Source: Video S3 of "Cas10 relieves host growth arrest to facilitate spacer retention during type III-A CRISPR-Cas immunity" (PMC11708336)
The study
The authors give Staphylococcus aureus RN4220 a plasmid with the S. epidermidis type III-A CRISPR-Cas locus (pCRISPR) and one chosen spacer, infect the cells with phage, and compare spacers that match different phage transcripts.

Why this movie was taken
It follows single cells with wild-type pCRISPR and spc47, which targets gp47, a phage gene transcribed late in the lytic cycle. The phage, ΦNM4γ4gfp, carries gfp, so green reports GFP made from the phage genome inside a cell. Grey is phase contrast. Single panel. Cells sit in a microfluidic chamber at 37°C under BHI medium flow; phage is flowed in for 20 min, then medium again. By the methods, phase images were taken every 2 min and GFP images every 10 min. The printed label starts at 0 min pre-infection and ends at 600 min post-infection, so it is not one continuous count. Scale bar 10 µm. The paper does not name the dark cross-shaped objects.

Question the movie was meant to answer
How do individual cells with this spacer behave after phage is added, in fluorescence, division and survival?

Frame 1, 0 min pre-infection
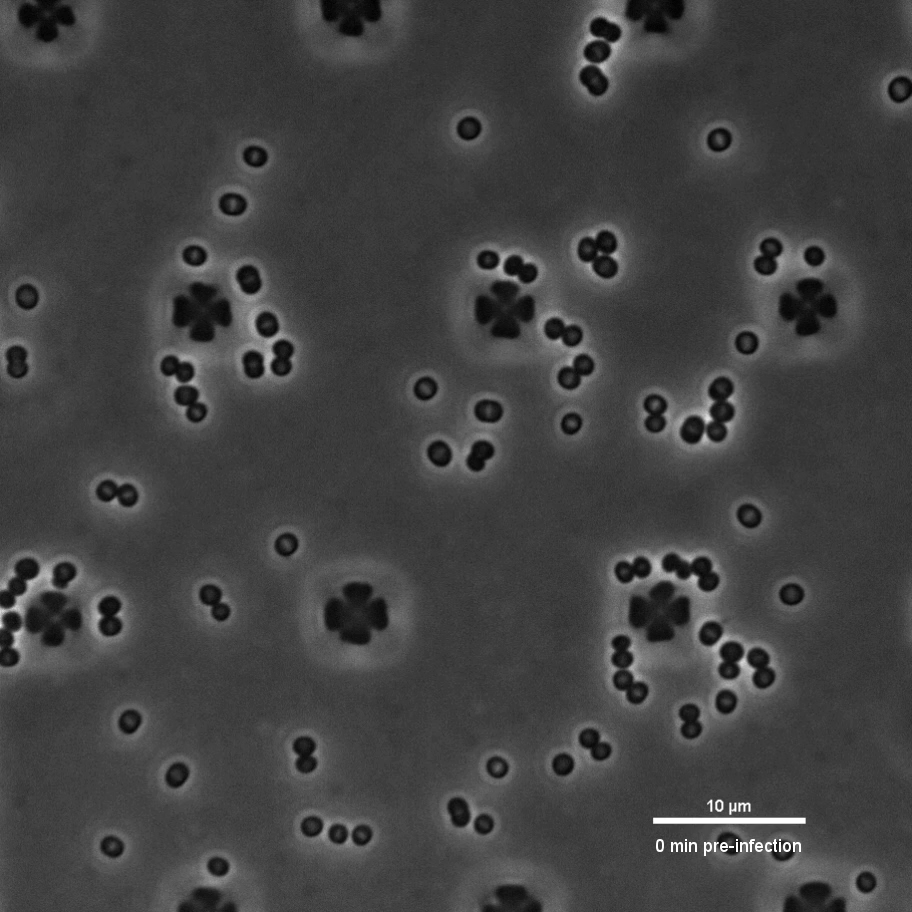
These are Staphylococcus aureus cocci carrying a type III-A CRISPR plasmid, still uninfected: no cell shows GFP, and the phase-dark bodies look intact. The population seems to be in the division cycle, since many cells sit as attached sister pairs, some are elongated or constricted at the middle, and others are round singles. Staphylococci build a septum across the middle and split into two daughters that often stay attached, though a single frame cannot show growth rate. The regularly repeated crosses are probably chamber structures, not biology.

From other work, each cell should hold Cas10-Csm complexes loaded with crRNA. When the guide pairs with a phage transcript, Cas10 cuts DNA and makes cyclic oligoadenylates, which activate Csm6, a non-specific RNase that degrades host as well as phage RNA. Immunity therefore waits for transcription of the target. With spc47, the gp47 transcript comes late, after the phage genome has had time to replicate, so Csm6 activity may be prolonged and costly to the host.

The experiment asks which outcome follows in each infected cell: lysis, stalled growth, or clearance and renewed division. GFP will report expression from the phage genome, so a cell that stays dark could be uninfected or could have stopped the phage before GFP accumulated.

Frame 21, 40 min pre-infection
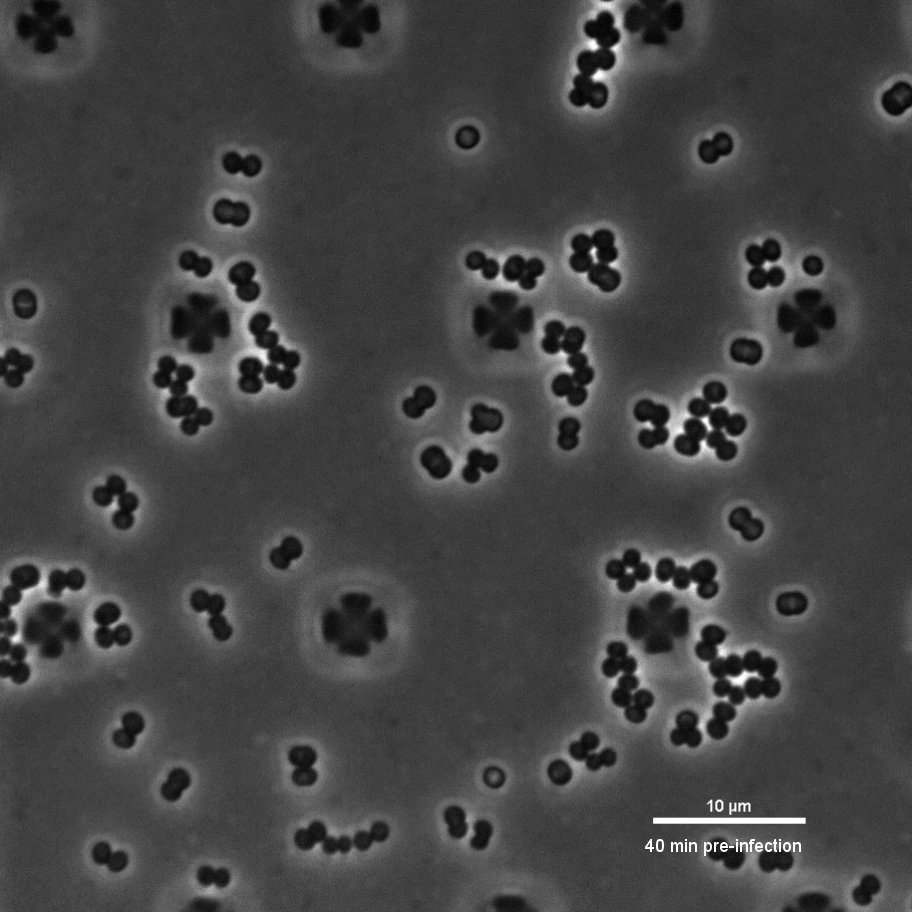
The uninfected cells are growing and dividing, so the culture is healthy before phage arrives. Over these 40 min most cells complete about one division: many lone cocci become pairs, and many pairs become compact or zigzag groups of four. Neighbours do so at different times, so the population is not synchronised. One lone cell elongates over about 20 min, then becomes a constricted pair within the next 10 to 15 min. In other studies, S. aureus finishes its septum first and then the outer wall splits abruptly, leaving daughters hinged at one side, which fits the angled pairs here. Successive septa at right angles would explain why pairs yield clusters rather than straight chains.

A few cells do not divide, and one lone coccus turns paler, perhaps from damage or loss of contents. Some cells therefore fail without phage, a background to remember later. No GFP is seen. Steady division suggests that Csm6 is idle without a target transcript, though no plasmid-free cells are shown for comparison.

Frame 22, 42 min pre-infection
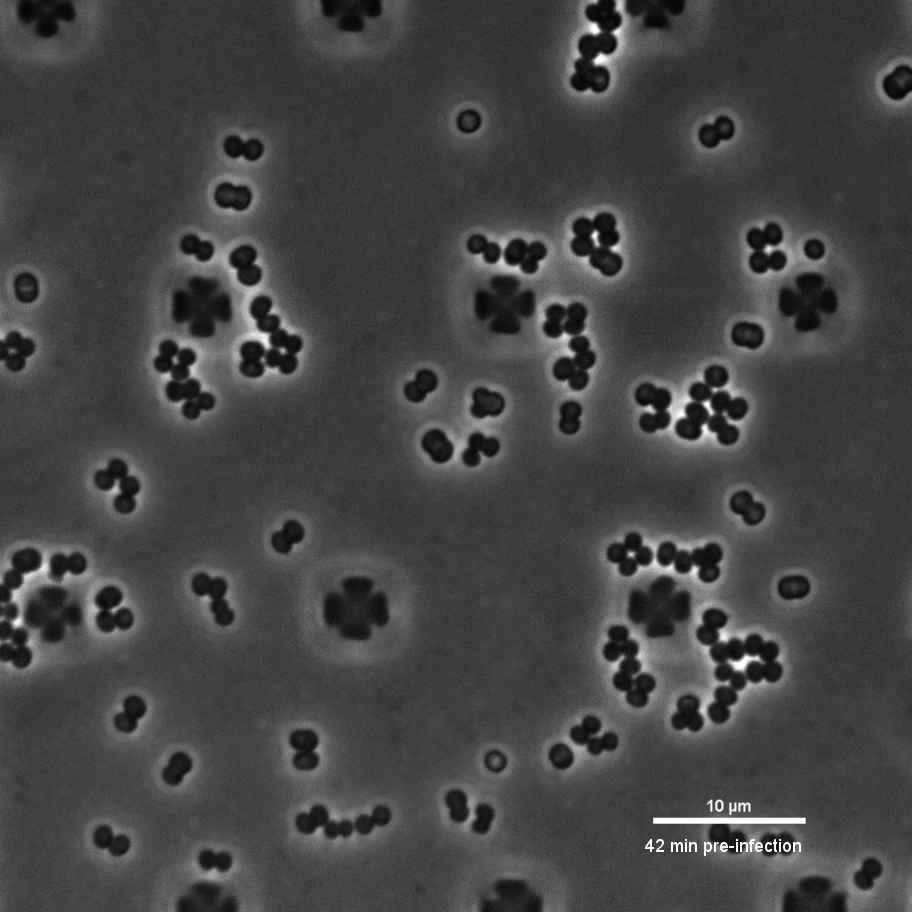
The cells are still uninfected and growing, and the clearest event is one daughter-cell separation. In the cluster beside the upper-middle cross, a large elongated coccus becomes two distinct cells within these 2 min, turning a group of three into a compact four. The septum had probably been built beforehand. In other work, wall hydrolases help split the septum, and the final S. aureus separation is a mechanical crack that takes milliseconds (PMC4999543), which would fit the abruptness here, though 2 min only sets an upper limit on its speed. The new sisters remain touching.

Most other pairs, including constricted ones, hardly change, as expected when the interval is a small fraction of the cell cycle and the cells are unsynchronised. The pale coccus stays pale without disintegrating. The cells' shared displacement is stage drift, since the crosses move with them. No GFP is visible, so nothing yet tests immunity.

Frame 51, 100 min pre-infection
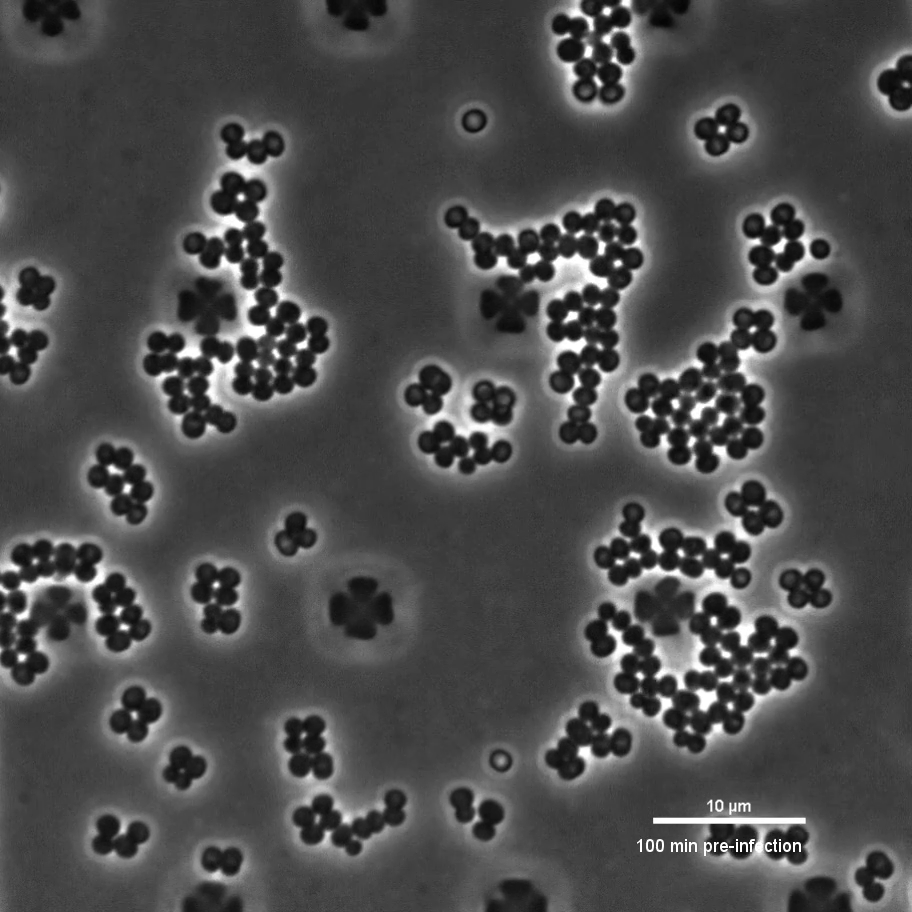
The uninfected cells keep dividing, and about one more round over these 58 min turns scattered pairs into tetrads and separate groups into packed, one-cell-thick microcolonies. The two neighbouring clusters right of centre roughly double in number and merge, because daughters stay adherent and push outward as they grow; medium flow does not visibly wash them away.

Sister cells often keep similar time. The constricted pair beside the right-hand cross and the pair below it each become a group of four between about 62 and 72 min, probably because sisters inherit similar size and cycle stage. The match is imperfect: one pair near the central lower cross becomes only three cells, and another near the bottom remains two.

Three lone cocci, including the pale one, still do not divide. They could be dormant or damaged, and they show that non-division alone will not prove an immune response. No GFP is visible. Growth continues while CRISPR presumably has no phage transcript to detect.

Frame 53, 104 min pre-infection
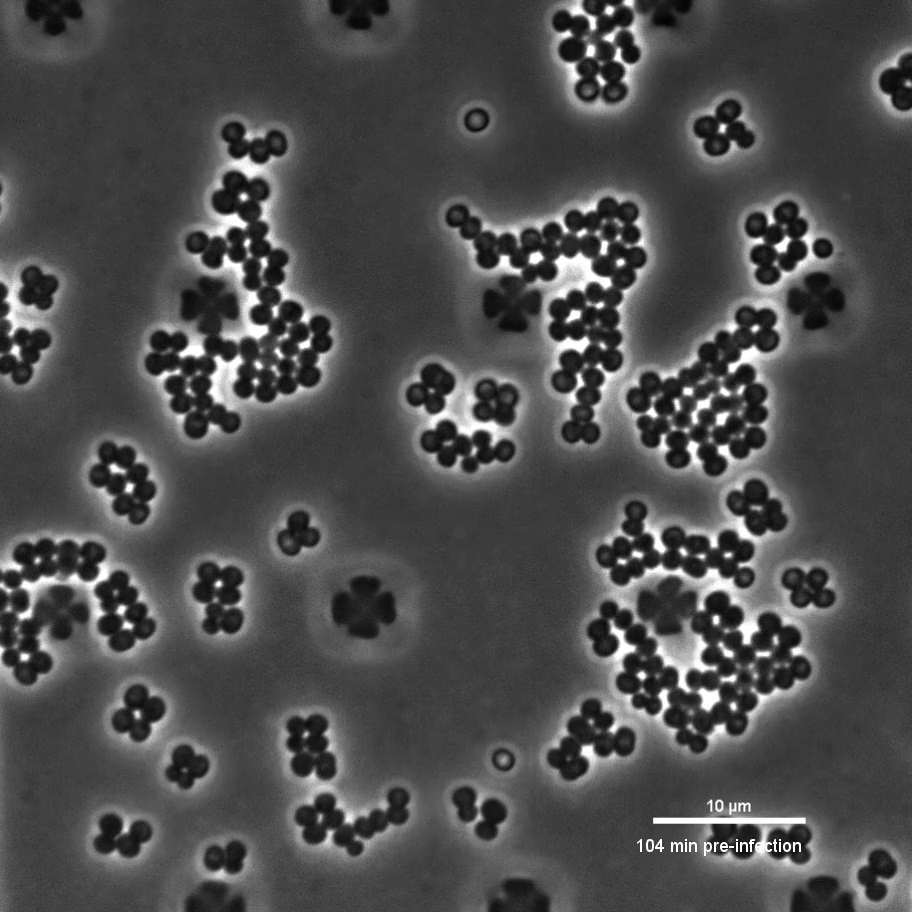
The uninfected cells are still finishing divisions one at a time, and three isolated groups show it clearly. In the tetrad at upper right, one coccus resolves into two smaller, angled daughters between 102 and 104 min, making five cells while its three neighbours stay whole. One cell of the tetrad just below the large right-hand microcolony also splits by 104 min. In the bottom pair that had lagged, one partner now looks like two cells, so that pair was slow rather than arrested. Sisters can therefore drift apart in timing, perhaps because they differ in size or septum completion.

Inside the large microcolony, the cells nearest the adjoining tetrad divide or shift into a narrow file. Daughters swinging apart at their hinge probably push neighbours into new positions, although crowding obscures individual lineages. The lone cocci remain undivided, and no GFP is visible.

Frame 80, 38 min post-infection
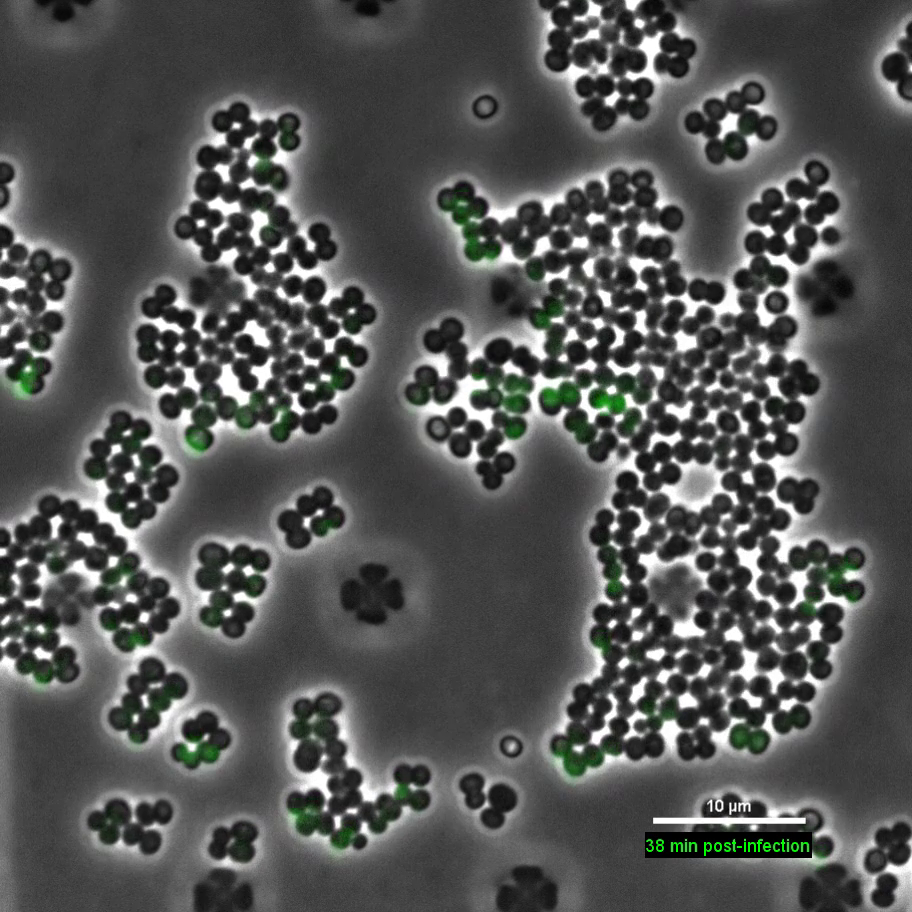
Phage has now entered cells and is expressing its genes: the GFP image taken at 20 min shows scattered positive cells, where the one at 0 min showed none. Positive cells lie mostly along microcolony margins and in small groups, while packed interiors stay largely dark, probably because outer cells meet phage first. Bright and dim neighbours may differ in entry time, number of infecting phages or genome copies.

The GFP shown at 38 min is still that 20 min image, since in this movie a new one appears only every 20 min. It therefore says nothing about whether infection spread, brightened or faded between 20 and 38 min, nor exactly when before 20 min expression began. The phase images are current: cells remain intact with no clear burst. It is too early to credit immunity, because late gp47 transcription may only be starting.

The population still grows, and the right-hand microcolonies fuse into one sheet; with GFP out of date, the share contributed by infected cells cannot be told. A few cells look enlarged, perhaps delayed in division. The two pale, isolated cocci remain single and GFP-negative at 20 min, which fits inactive cells.

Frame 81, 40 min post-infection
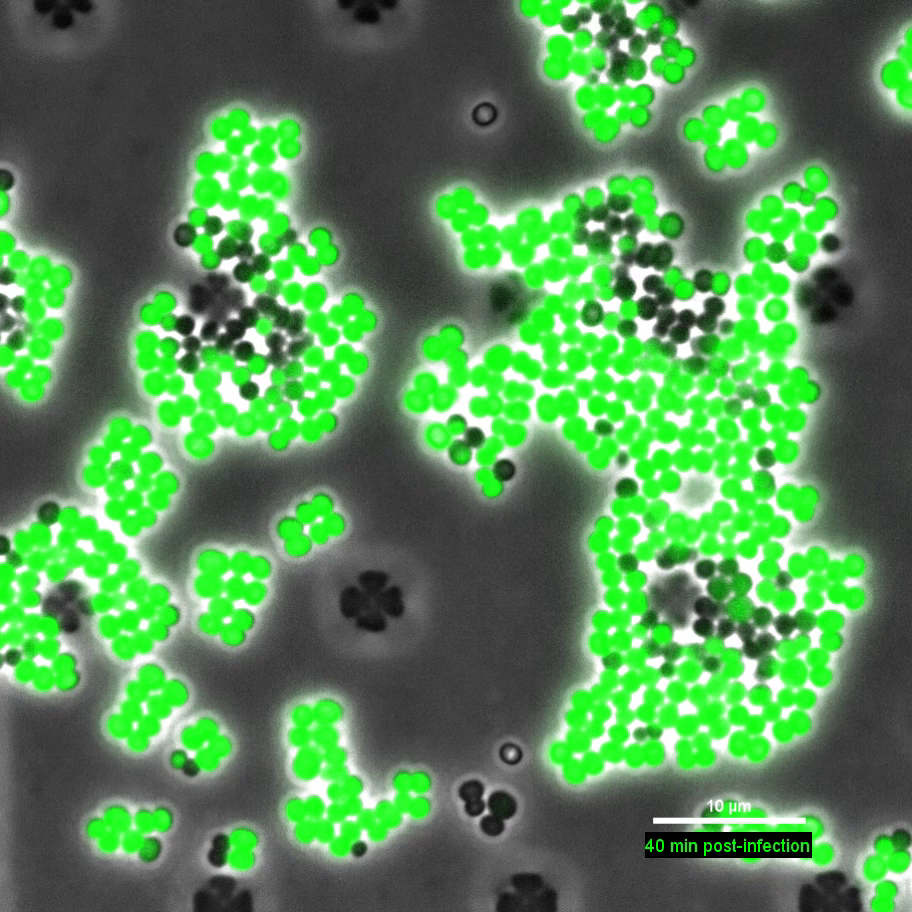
Most cells are now expressing the phage genome strongly: GFP fills nearly all margin cells and many interior ones, and whole small clusters are positive. The previous GFP image dates from 20 min, so this rise built up over as much as 20 min rather than 2. Genome replication, which multiplies gfp copies, together with GFP maturation could explain it. Many cells shown dark at 38 min were probably already infected.

Dark cells remain mostly in microcolony centres and beside the crosses, supporting the idea that outer cells intercept phage first. Exposure is not everything, though: one isolated group of four, beside the pale lone coccus near the bottom, stays dark or nearly so, and some small clusters mix dark and positive neighbours. The four cells beside the bottom-left cross, for example, are two dark and two bright. Dark cells may have escaped infection, be at an earlier stage, or have stopped the phage early.

Positive cells remain intact, with no visible lysis. Spc47 has not prevented GFP expression, as expected for a late target, but whether these cells survive is still open.

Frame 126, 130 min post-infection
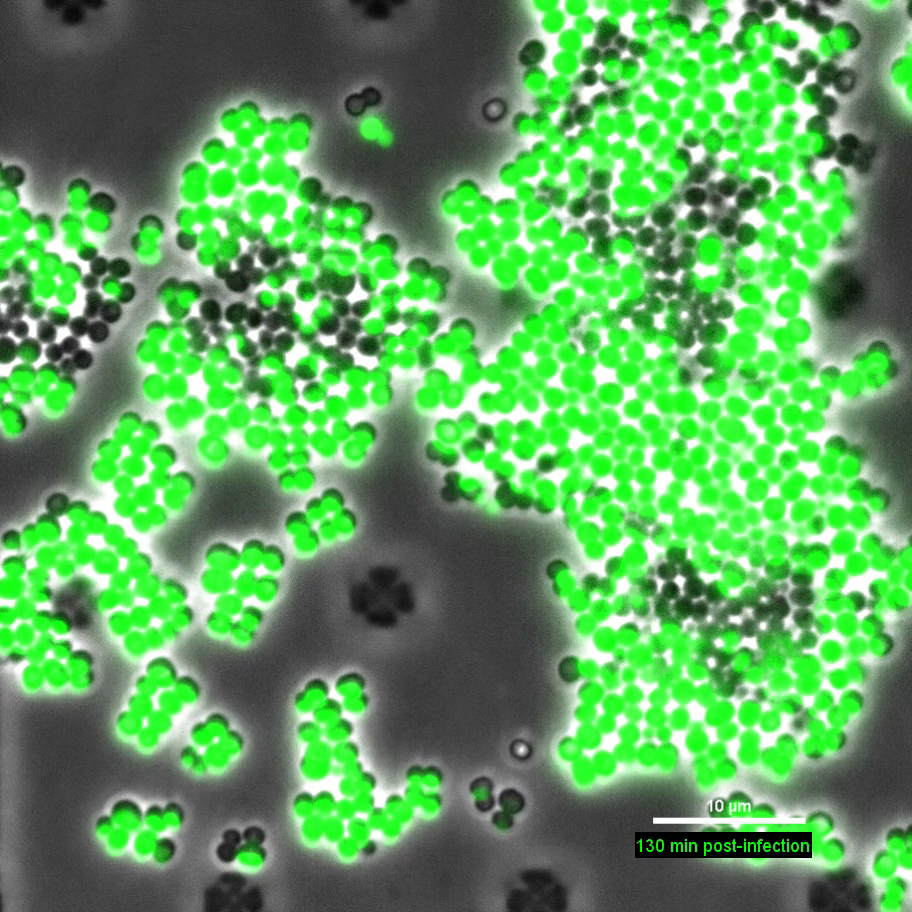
Infected cells have entered a prolonged standstill: almost none burst or divide. The fully GFP-positive groups away from the large sheets, including the L-shaped cluster near the bottom and the small clusters to its left, keep almost the same cell number and arrangement over 90 min, though uninfected cells earlier completed about one division per hour. A very large infected cell in the arm of the L carries a septum-like line yet never separates. Csm6 cutting host and phage RNA after gp47 is transcribed would explain this, but phage takeover could also stop growth, and this movie does not measure RNA. The standstill is not always stable: one of two bright cells beside the bottom-left cross loses most of its GFP between 100 and 120 min and becomes smaller without dividing, so its contents probably leaked.

Meanwhile, cells in the sheets keep multiplying, pushing neighbours outward until separate microcolonies fuse. Dark interior cells are probably the main source. Their patches shrink by 60 min as more cells become GFP-positive, then widen by 130 min, fitting late infection followed by outgrowth of GFP-negative cells. Dark margin cells are less certain, because the GFP image, renewed every 20 min, lags moving cells.

The isolated dark four stay four, and three of them show weak to moderate GFP, so they were infected rather than healthy escapees.

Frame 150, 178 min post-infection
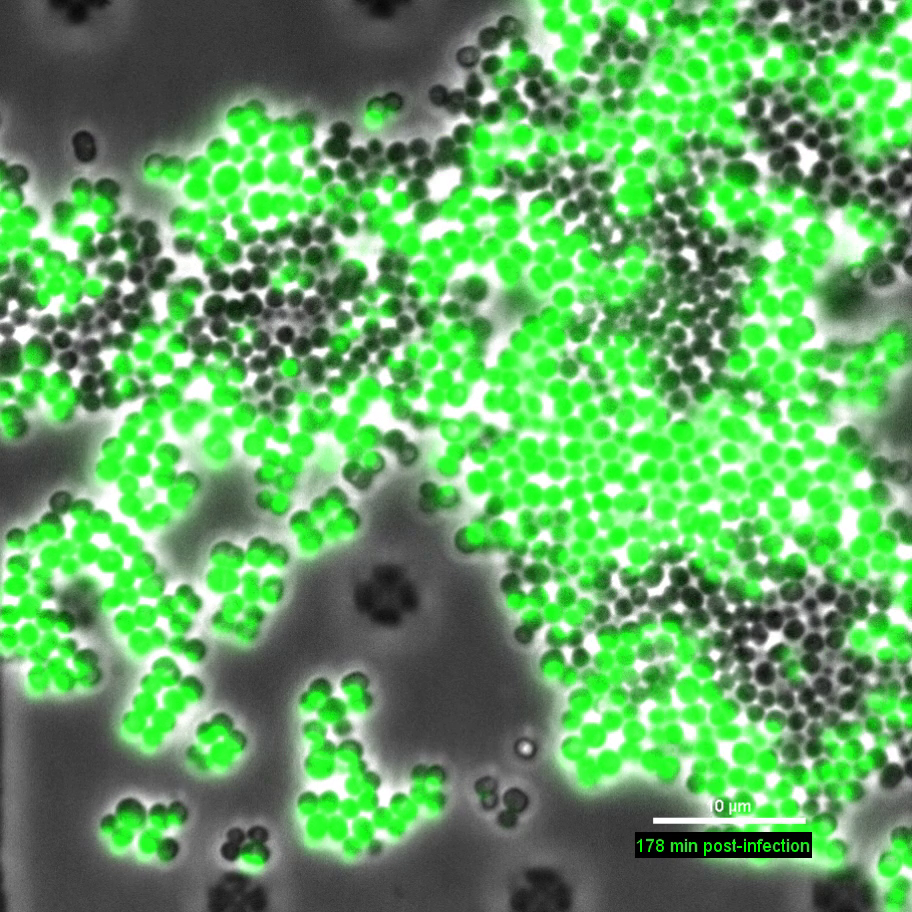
GFP-negative cells are now driving the population's growth, while most strongly GFP-positive cells stay at a standstill. The dark patch in the lower part of the large sheet more than doubles in area, packed with small cocci typical of ongoing division. Its growth pushes GFP-positive neighbours aside, helping to join the left and right microcolonies. In contrast, the L-shaped group and the small clusters to its left keep almost the same cells and arrangement, now for over two hours after becoming GFP-positive, or about two missed divisions at the earlier rate. Some of their cells have begun to dim without dividing, so this loss is not dilution.

Dark patches no longer shrink, and no wave of lysis appears, so infected cells are probably releasing few phages. This would be a population-level defence: stalled hosts hold the infection while spared neighbours regrow. Dim cells bordering the patches could instead be survivors diluting old GFP by division, but crowding hides their lineages.

The isolated group of four is deteriorating rather than just waiting. From about 140 min its two upper cells turn pale, and the smaller becomes a ring with a bright centre. Such loss of phase density suggests leakage and slow death.

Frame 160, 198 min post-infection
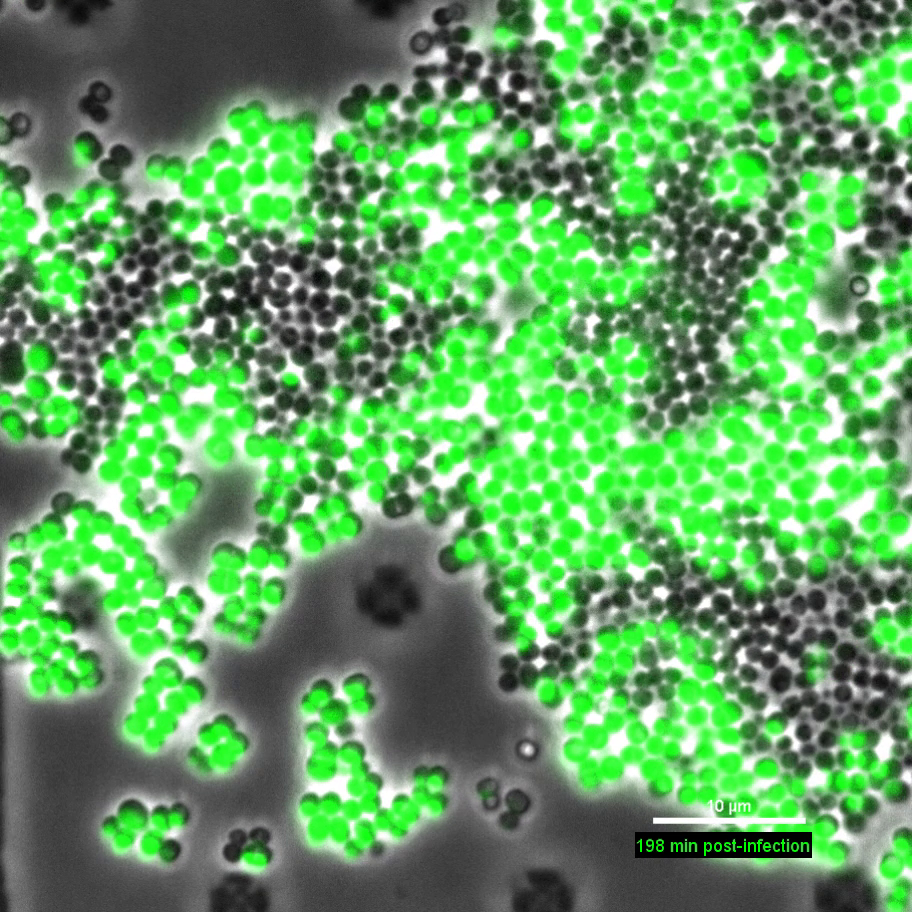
GFP-negative cells continue to outgrow the stalled, strongly GFP-positive ones, and their growth is remodelling the sheets. Over 20 min the dark populations in the left sheet and the upper middle widen and meet, gaps between lobes fill, and bright cells end up in smaller islands. Since the L-shaped group and nearby small clusters keep the same cells, the islands are probably being pushed apart rather than cleared by lysis. Many stalled cells also look larger than the packed dark cocci, which fits blocked division with some continued enlargement, although strong GFP exaggerates their outlines.

Small, dim cells also spread right of centre. They could be survivors diluting old GFP, but weak new expression or neighbouring glow remains possible. Partial GFP crescents appear even on stationary clusters, because the older GFP image is slightly out of register, so they do not show movement or polar GFP.

Several cells appear suddenly beyond the upper-left margin, too quickly for division of the one pair there, so flow probably carried them in. The isolated four does not divide, and its two pale cells do not recover.

